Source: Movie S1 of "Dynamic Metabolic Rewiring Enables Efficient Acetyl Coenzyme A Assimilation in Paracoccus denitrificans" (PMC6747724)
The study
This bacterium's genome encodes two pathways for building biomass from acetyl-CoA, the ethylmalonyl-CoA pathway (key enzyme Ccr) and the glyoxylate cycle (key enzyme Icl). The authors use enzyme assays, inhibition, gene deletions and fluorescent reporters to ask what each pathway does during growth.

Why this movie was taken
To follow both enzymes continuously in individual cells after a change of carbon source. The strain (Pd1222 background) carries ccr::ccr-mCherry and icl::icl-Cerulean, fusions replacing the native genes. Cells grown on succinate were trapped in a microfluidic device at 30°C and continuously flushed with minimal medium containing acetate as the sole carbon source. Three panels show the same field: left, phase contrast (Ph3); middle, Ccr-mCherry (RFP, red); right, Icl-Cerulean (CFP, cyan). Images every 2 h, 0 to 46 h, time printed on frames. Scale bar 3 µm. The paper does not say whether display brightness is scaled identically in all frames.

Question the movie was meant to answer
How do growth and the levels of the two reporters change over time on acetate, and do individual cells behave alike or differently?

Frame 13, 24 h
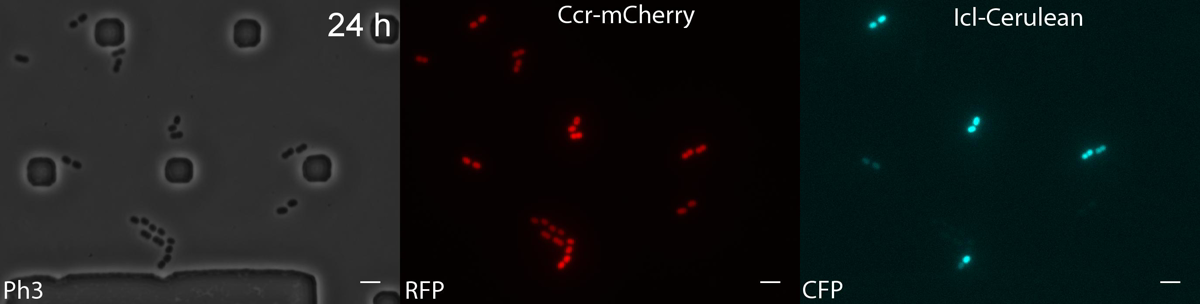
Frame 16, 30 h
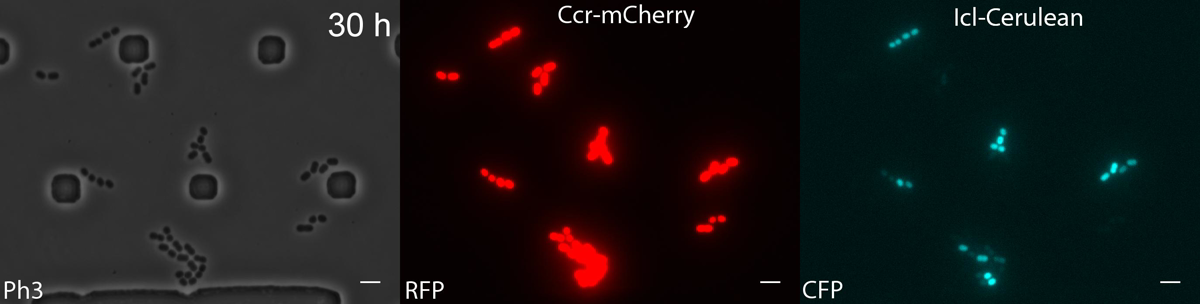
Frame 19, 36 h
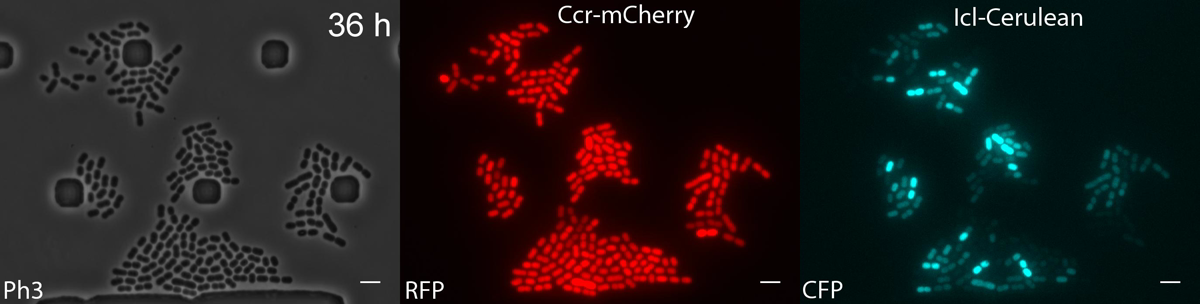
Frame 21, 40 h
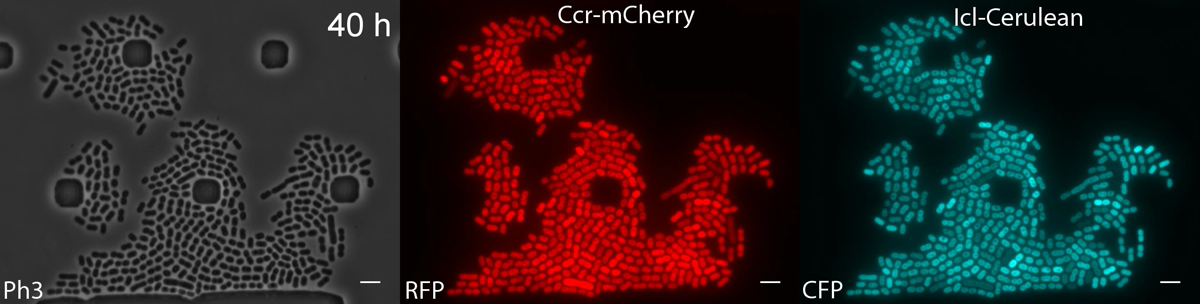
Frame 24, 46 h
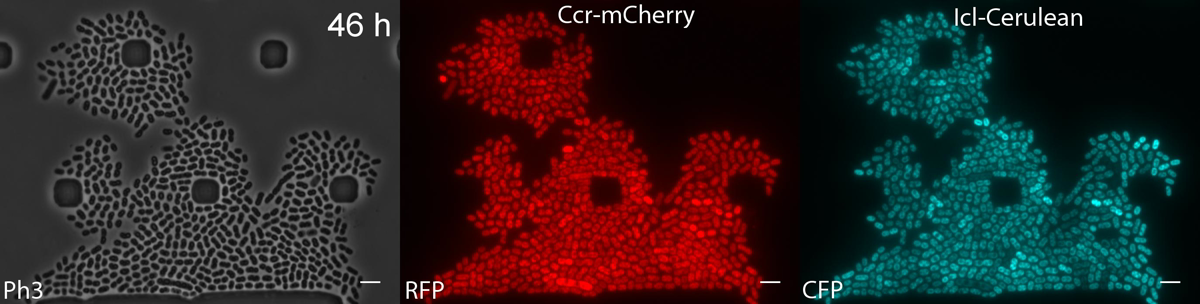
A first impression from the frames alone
Separated colonies accelerate growth almost together, whatever their Icl state. Seen: after about 30 h of lag and slow growth, every colony speeds up between 32 and 36 h. Total counts in the notes rise from about 67 to 118 to 250 at 32, 34 and 36 h. Icl-dark groups, such as the one below the upper-left pillar, accelerate alongside Icl-bright ones. This contrasts sharply with the cell-by-cell timing of first divisions and Icl switching. Inference: a field-wide cue such as medium, oxygen, temperature or a secreted or consumed metabolite fits better than independent completion of adaptation in each cell. Field position and Ccr brightness jump between 28 and 30 h, so an intervention on the rig is a serious alternative. A shared biological cue under constant flow would be unexpected.

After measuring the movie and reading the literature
All colonies speed up, then slow, together
In the one chamber filmed, all nine groups of bacteria that I followed jumped roughly fourfold in growth rate within about an hour and a half of each other after 32 hours of slow growth, then nearly stopped together, which suggests a change in their shared surroundings; what changed cannot be told from the movie.

What cannot be tested comes first: this is one chamber, with frames every 2 h, no logs and no other movie. The cause of the effect is therefore inferred.

The effect itself is clear. I followed nine founder groups in phase contrast. For 32 hours whole-field area grew at 0.02-0.12 per hour; in the next two intervals at 0.32 and 0.35. Nine of nine groups reached 0.27-0.38 per hour over 32-36 h, 3.2 to 5.4 times their earlier rate. Interpolated onsets lie between 31.7 and 33.1 h, and four thresholds agree. Since neighbouring groups are not independent, I also merged them: four of four spatial clusters start at 31.85-32.6 h. Pillar spacing and sharpness exclude zoom and focus. By contrast, mean Icl signal rose anywhere from about 10 h to 38 h.

"Whatever their Icl state" needs narrowing. Only two of nine groups were still mostly dark at 36 h (6 of 8 and 12 of 13 units). Both reached 0.31-0.36 per hour, but both started last, at 32.6 and 33.1 h. A third group, dark on average at 32 h, accelerated early but switched Icl on meanwhile. Before the burst, bright groups grew somewhat faster than dark ones (0.065 against 0.048); at 34-36 h both averaged 0.346.

The first reader missed the sequel: four of four clusters fall to 0.01-0.07 per hour after 38 h, as cells narrow and shrink. An up-shift followed by a down-shift suits changing surroundings better than cells finishing adaptation.

I favour a technical change in the field, about 65%. The field moved by about 20 pixels at 28-30 h and the red display jumped at 30 h. Against this, growth was still slow at 28-30 h, and Methods report only continuous flow at 30 C. A shared biological cue (about 15%), irregular frame timing (10%) and independent adaptation (7%) remain. Collective exit from lag is known in Pseudomonas fluorescens droplets; what is left as new is its appearance across lineages out of step in Icl, in one flow chamber.

The passages read and Figs 4-7, S5 and S6 do not report it. Fig 7, the only figure of this experiment, plots the reporter ratio, which collapses at 32-38 h, in the burst window. The timing of that switch in the device could therefore reflect the same change. The batch evidence for the switch stands independently.

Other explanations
1. Shared biological cue (secreted or consumed metabolite, CO2), about 15%. For: collective exit from lag is described in P. fluorescens; larger groups tended to start earlier (Spearman -0.57, p=0.11, n=9, not significant). Against: continuous flow should dilute a cue; abrupt step; small separate groups reach the same rate; near-arrest follows.
2. Irregular frame timing, about 10%. For: stage shift and display jump could mark a restart. Against: needs at least two to three stretched intervals in a row; narrowing cells show a change of physiological state. Not excludable without time stamps.
3. Independent completion of adaptation, about 7%. For: batch cultures also lag and then accelerate (Figs 5, 6, S5); the two mostly dark groups are last; ULbelow switched Icl on during its burst. Against: 9 of 9 onsets within about 1.5 h although Icl onset spans about 10 to 38 h. A resampling test using the doubling-time spread gave p<0.0001, but it overstates the case because slow growth inflates that spread.
4. Segmentation, focus or zoom, <3%: four thresholds agree and pillars are constant.
Cause of late near-arrest (nutrient or flow exhaustion, crowding) is untested; the small left colony slows too, less completely (0.03-0.07 /h).

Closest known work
Nearest: PMC10117806 (passages opened): P. fluorescens droplets, exit from lag behaves as if one leader cell triggers all. Same: collective exit. Differs: closed droplets, many replicates, no carbon switch under flow. Left as new here: a near-simultaneous up-shift and later near-arrest of lineages out of step in Icl expression, in one flow chamber, cause unknown.
PMC6747724 (source, opened): same movie, reports the reporter switch, not synchrony of growth.
PMC3640066 (passages opened): E. coli glucose-lactose shift under flow; resumption spread between lineages, the opposite outcome.
PMC10370305 (passages opened): RamB in the same organism; acetate growth 0.4 /h, 0.2 /h without RamB. The 0.27-0.38 /h burst is therefore within known acetate rates. No synchrony result in passages read.
PMC8353029 (passages opened): PHB granules in P. denitrificans; a possible but untested identity for late inclusions.

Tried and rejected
Zoom or focus change: rejected. Threshold effect: rejected at four thresholds. Fixed-region assignment let colonies cross borders and had a shifted column header; replaced by lineage propagation; only its totals and merged clusters are used. Pillar tracking failed at 30 h, fixed. "About fivefold" in my first draft was too high: per-group ratios are 3.2-5.4, about fourfold. "Independent of Icl state" narrowed: only 2 of 9 groups stay mostly dark to 36 h, and they start last. Loss of Icl in the right-pillar group at 34-36 h is roughly what dilution plus rescaling gives; not claimed. Literature searches found no report of synchronous acceleration on acetate.

